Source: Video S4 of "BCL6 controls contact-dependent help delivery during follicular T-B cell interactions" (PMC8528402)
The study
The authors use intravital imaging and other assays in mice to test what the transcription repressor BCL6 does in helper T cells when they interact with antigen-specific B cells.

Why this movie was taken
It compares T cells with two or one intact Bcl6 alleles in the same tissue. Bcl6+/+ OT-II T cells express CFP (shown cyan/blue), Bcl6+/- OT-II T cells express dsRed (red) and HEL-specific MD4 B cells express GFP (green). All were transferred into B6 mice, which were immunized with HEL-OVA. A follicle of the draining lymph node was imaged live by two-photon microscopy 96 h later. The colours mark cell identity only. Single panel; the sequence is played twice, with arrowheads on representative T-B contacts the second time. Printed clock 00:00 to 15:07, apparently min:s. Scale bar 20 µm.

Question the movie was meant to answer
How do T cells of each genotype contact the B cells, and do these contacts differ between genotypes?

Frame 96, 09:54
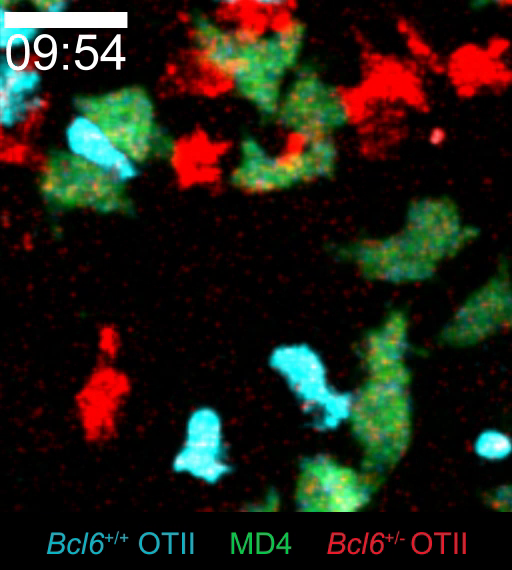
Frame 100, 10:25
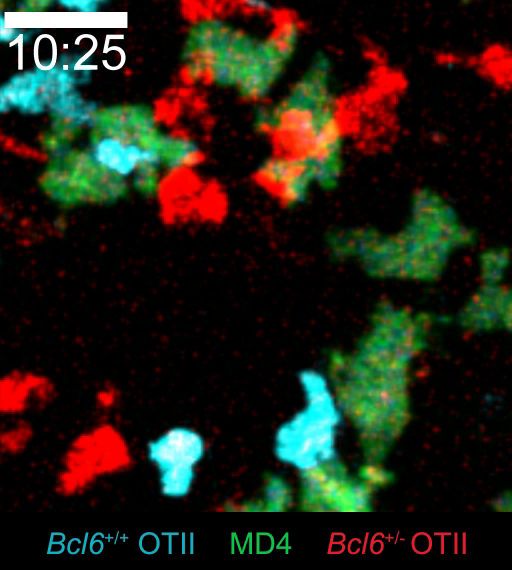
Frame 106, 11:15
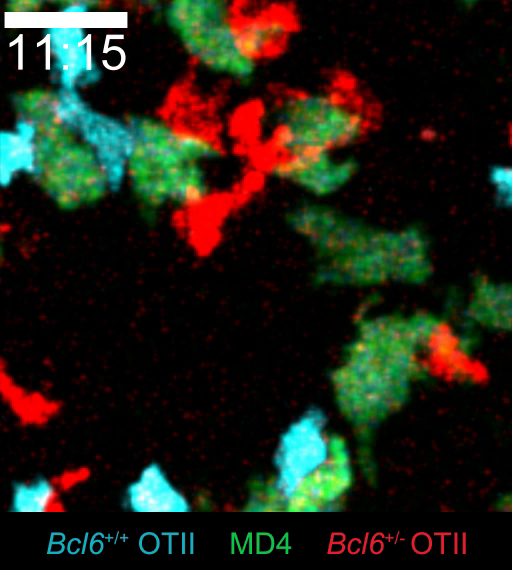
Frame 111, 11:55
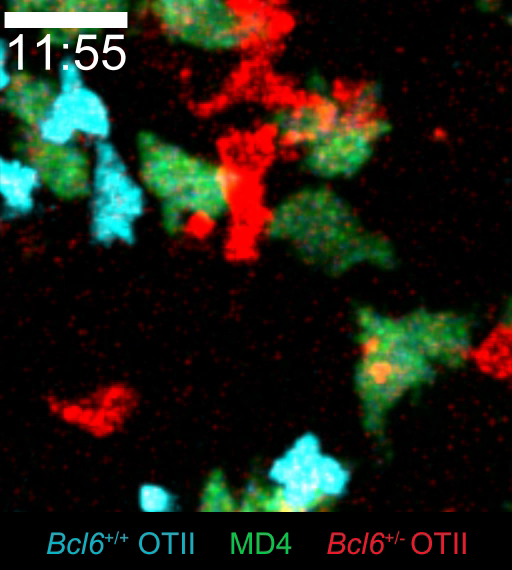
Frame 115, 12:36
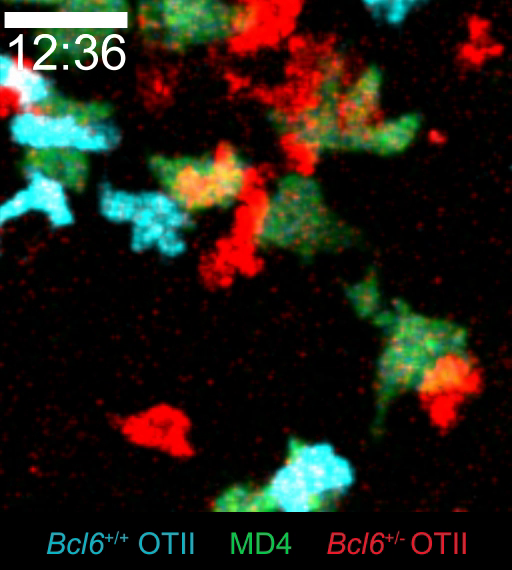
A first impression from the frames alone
A possible five-minute Bcl6+/- association is hidden as depth overlap. Seen: dsRed overlaps or abuts this B cell in every sampled frame from 09:54 to 15:07, shifting between edge, patchy and broad overlap without a clear dsRed-free frame. The notes assume several T cells took turns, but the projected overlap does not establish that. Inference: one Bcl6+/- T cell could have crawled above or below the B cell throughout, making this one of the longest contacts in the movie. Serial visits by several cells, or T-cell fragments carried by the B cell, are also possible. This site bears directly on whether retention differs by genotype, and tracking visible in-plane outlines would tend to miss it.

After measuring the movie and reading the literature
Five minutes of overlap, probably by several cells
Red T-cell signal stays on or beside one group of B cells for five minutes in this flattened movie, but several red bodies come and go there, and the images neither show nor rule out that one of them stayed throughout.

Three-dimensional tracking would settle this question, and it cannot be done: the movie is a flattened view. What can be tested leans against one hidden T cell but does not exclude it.

The observation holds. Red touches the B-cell mask in 32 of 32 unique frames from 09:54 to 15:07. Unbroken touching is not rare in this crowded field: 144 of 1,820 placements of the same moving mask elsewhere or earlier also had it. The amount of red is rare, though; only 4 of 1,820 matched it. So T cells are concentrated here, and chance overlap alone does not explain the site.

The continuity seems to belong to the place and not to one cell. Two green bodies overlap at the start, so even the B partner is uncertain. A bright red body appears over them and shifts left by about 11:45, when strong red cover drops from 37% to 3%, though not to zero. New red arrives from the upper left at 11:56, and three bodies are visible around 13:36-14:17. A dim body that had sat nearby since the start probably adds to the patchy overlap; its nature and later identity are unknown.

Linking red bodies from frame to frame gave no track through the whole window in 8 of 9 settings. One setting did link a track touching in 29 of 32 frames. The same linker followed cyan signal in a less crowded area for at least 40 of 48 frames in 4 of 6 settings and broke in the other two. A single resident for the last three minutes is quite possible, and one for all five minutes is unlikely, about 12%.

Even if it were true, little would follow. Fig 2B plots several Bcl6+/- contacts beyond five minutes, two near sixteen, with no difference in duration between genotypes. The first reader's caution about depth is fair: Fig S3 says surface engagement was traced in projection. Nothing here shows that this favours one genotype; this is one site, and the wild-type control movie was not analysed cell by cell.

One loose end: Fig S3 shows this same field with a clock running twice as fast as the movie's in four of four matched panels. Cell displacements lean towards the movie clock but do not settle it.

Verdict: the overlap is real, several bodies probably make it up, real contact is untested, and contacts of this length are already in the paper.

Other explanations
1. One Bcl6+/- T cell above or below the B cell for the whole window: about 12%. For: no red-free frame; 1 of 9 link settings (29 of 32 frames). Against: 8 of 9 settings; strong red down to 0.03 at 11:35-11:45; bodies seen arriving and leaving.
2. One T cell for part of the window, about 11:56-15:07, roughly 3 min and cut off by the movie end: about 40%, compatible with the best reading. For: tracks from 111-114 to 133 in 3 of 9 settings (17-20 touching frames). Against: broken in the other 6.
3. The dim body present since 00:00 supplies part of the overlap: about 60%. Whether it is a slow T cell, a cell partly outside the imaged depth, a dying cell or a phagocyte is untested.
4. Pure chance overlap in depth with no local gathering: about 5%. For: 144 of 1,820 placements touched in every frame. Against: only 4 of 1,820 had as much cover. The earlier whole-movie shift test was mixed: 2 of 5 shifts matched or beat the longest real run (6.9 min, not tied to this site), but real mean contact (0.57) exceeded all five shifts (0.47-0.54).
5. T-cell fragments carried by the B cell: about 5%; several bodies are cell-sized and seen outside the B outline.
6. Bleed-through or repeated frames: rejected.

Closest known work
PMC8528402 (opened; source) is nearest: same experiment, and Fig 2B already contains Bcl6+/- contacts over 5 min. What is left as new is only the detail of this one site and the clock mismatch, neither a biological result.
PMC6099157 (opened, passages; review): transient but extensive T-B entanglement, citing Liu et al. 2015; no Bcl6 dose and no depth question.
PMC6104813 (opened, passages; same group, PD-1): cites entanglement; no matching measurement in the passages read.
Liu et al. 2015 itself was not found. PMC1088276, tried from memory, was not in the collection.

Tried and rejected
My first reading, that projection and chance explain the overlap, was dropped: cover at this site is above 1,816 of 1,820 other placements. The fixed-position tracker tied to a small landmark lost it early. Component counts and links depend on threshold and are support only. The red-free control is partly circular. Whole-movie run lengths merge B cells and are not tied to this site.

